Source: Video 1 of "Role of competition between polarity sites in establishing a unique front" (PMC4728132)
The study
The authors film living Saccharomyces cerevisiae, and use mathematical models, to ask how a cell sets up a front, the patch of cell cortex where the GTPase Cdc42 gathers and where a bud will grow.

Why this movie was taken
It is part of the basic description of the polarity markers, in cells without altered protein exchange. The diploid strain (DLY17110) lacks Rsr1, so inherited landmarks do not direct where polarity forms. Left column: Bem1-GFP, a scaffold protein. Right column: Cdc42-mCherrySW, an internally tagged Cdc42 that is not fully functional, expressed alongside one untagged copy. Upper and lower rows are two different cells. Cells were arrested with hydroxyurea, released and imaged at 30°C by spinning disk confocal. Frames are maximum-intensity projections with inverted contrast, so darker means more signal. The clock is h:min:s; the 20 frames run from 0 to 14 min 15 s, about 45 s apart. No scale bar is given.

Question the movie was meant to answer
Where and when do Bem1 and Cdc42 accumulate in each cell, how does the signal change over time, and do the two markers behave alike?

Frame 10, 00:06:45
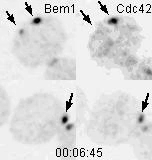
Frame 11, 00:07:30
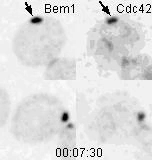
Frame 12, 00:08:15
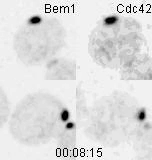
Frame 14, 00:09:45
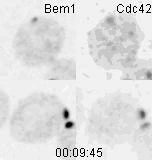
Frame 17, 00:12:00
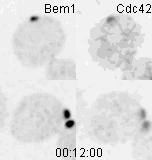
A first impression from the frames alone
An unopposed front nearly dissolves and regrows at the same place within about 90 s. Seen: Bem1 and Cdc42 are both dense at 8:15, shrink at 9:00, and are only a Bem1 speck and a Cdc42 smudge at 9:45. Both are dense again at the same cortical position at 10:30, with no second cluster on this cell's visible cortex. Established: positive feedback alone should stabilise a sole winner, whereas delayed negative feedback (for example inhibition of the GEF or GAP activation) can produce dips. Inference: the Bem1 speck preserves the location while Cdc42 is mostly lost, acting as a short-term positional memory that needs no Rsr1 landmark. Septins, a local actin or exocytic scar, or a lipid patch could hold the memory instead.

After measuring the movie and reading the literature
A yeast cell's front dips, then refills
In one yeast cell the only visible patch of polarity proteins lost most of its signal and partly refilled at the same spot within about 90 seconds, a known kind of oscillation that does not by itself show a positional memory.

No movie here blocks negative feedback, actin, septins or exocytosis in otherwise normal cells, so neither the cause of the dip nor a positional memory is tested. What follows separates what is seen from what is inferred.

Seen: the front in the upper cell of Video 1 loses most Bem1 and Cdc42 between 8:15 and 9:45 and recovers to about half by 10:30-11:15, 0.7-1.3 px from its earlier position after drift correction. Saturated pixels make the depth approximate. The outline and edge sharpness do not change with it, and the cell body is brightest at the low point. Across the movies opened, 5 of 5 cells with normal exchange show at least one Bem1 dip and recovery, 7 events in all; 0 of 4 measurable slow-exchange fronts do. In Video 2 the vesicle marker Sec4 stays bright while Bem1 almost vanishes, the cleanest evidence that such dips are not focus, though in one cell. These are examples chosen by the authors, not rates.

Return to the same place is not the rule. Drift-corrected shifts over the 7 dips are 1.0 to 6.9 px, and only 3 are within about 2 px. Both complete losses, in one Video 4 cell, moved 6-7 px, but a partial dip in Video 3 also moved 5.1 px. The second Video 4 loss happened while septins remained and still moved, which speaks against my earlier idea that septins hold the site. In the event in question Bem1 never vanished, so regrowth from the remainder is the simplest account.

Other results cut against a neat story. Cytoplasmic Bem1 mirrors the cluster in Videos 2 and 4 but not in Video 1. Cdc42 in the upper cell dips again at frame 18 without Bem1; this could mean Bem1 outlasts Cdc42, or only that the Cdc42 probe is noisy. A Bem1 mark on the partner cell at the crop edge coincides with the dip, so "unopposed" applies to the visible mother only.

Inferred: delayed negative feedback is the likely cause, because the source says winning peaks oscillate or disappear and traces this to Cdc24 phosphorylation. Figure 1C stops before this event and Figure 2 averages hide it; Figure 6 concerns slow competition. Okada 2013 describes earlier work as rapid in-place Cdc42 oscillations in rsr1 mutants. Howell 2012 itself could not be opened. The dip is confirmed, the feedback reading likely, the memory unproven, and the finding already known.

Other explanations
(1) Focus, rotation or display artefact: about 10% as the main cause. No focus marker exists in Video 1. Against: projection of a stack spanning about 7 micrometres, unchanged outline, steady Sec4 in Video 2. For: saturation exaggerates depth.
(2) Septin, exocytic or lipid mark holds the position: about 15%. For: Sec4 persists through the one Video 2 dip, which returns within 2.2 px. Against: in Video 4's second loss Cdc3 persisted, yet Bem1 returned 6.9 px away after drift correction (4.6 px raw). My first reading, that it returned closer over septin than without (6.3 px), did not survive this test. Rotation of cell and patch together is not excluded. Septins are reported to oppose Cdc42.
(3) Rival outside the view drains the front: about 5%. For: partner-edge Bem1 mark in exactly frames 13-14. Against: cytoplasm likely separate (inference), mother body bright at the dip. The whole pair cannot be seen, so not excluded.
(4) Bem1 remembers while Cdc42 is gone: about 10%. For: Cdc42 falls deeper than Bem1 in both Video 1 cells (0.046 against 0.067; 0.035 against 0.41) and at frame 18. Against: Cdc42 is a noisier, partly functional probe with a different threshold, so weak is not absent.

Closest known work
PMC3730058 (Okada 2013, opened, passages): nearest. It says negative feedback has been implicated in "rapid in-place oscillations of the Cdc42 cluster (Howell et al., 2012)" in rsr1-delta cells: same behaviour and genotype. Its own data concern septin-Cdc42 chasing and exocytosis.
PMC4728132 (source, opened): reports oscillation or loss of the winner; does not measure return position.
PMC7328677 (review, opened, passages): fluctuating, wandering Cdc42-GTP explained by delayed negative feedback; landmark-guided cells.
PMC3680131 (id tried from memory for Howell 2012): not in the open collection; primary paper unread. Kuo 2014 not found; known through the source.
PMC11259211 (abstract only): fission yeast tip oscillations, different organism.
Left as new: only the displacement per dip (7 events, 5 cells), which is descriptive.

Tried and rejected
Focus loss (outline flat; Sec4 control in Video 2). Duplicate frames (none). Cytoplasm-cluster anticorrelation in Video 1 (failed, rho -0.14). Septins holding the site in Video 4 (failed after drift correction). First measurement box included label text (discarded). Sphere-chance estimate not used because the site was not re-chosen at random. Sec4 entries before frame 15 in a check are mostly arrows. Video 7 rdi1 upper front left its fixed box in a check although it is visible in a check, so its trace is discarded; Video 7 CAAX upper declines to 0.30 of its maximum without a dip-and-recovery by the criterion. A check crashed part-way and was rerun as a check.

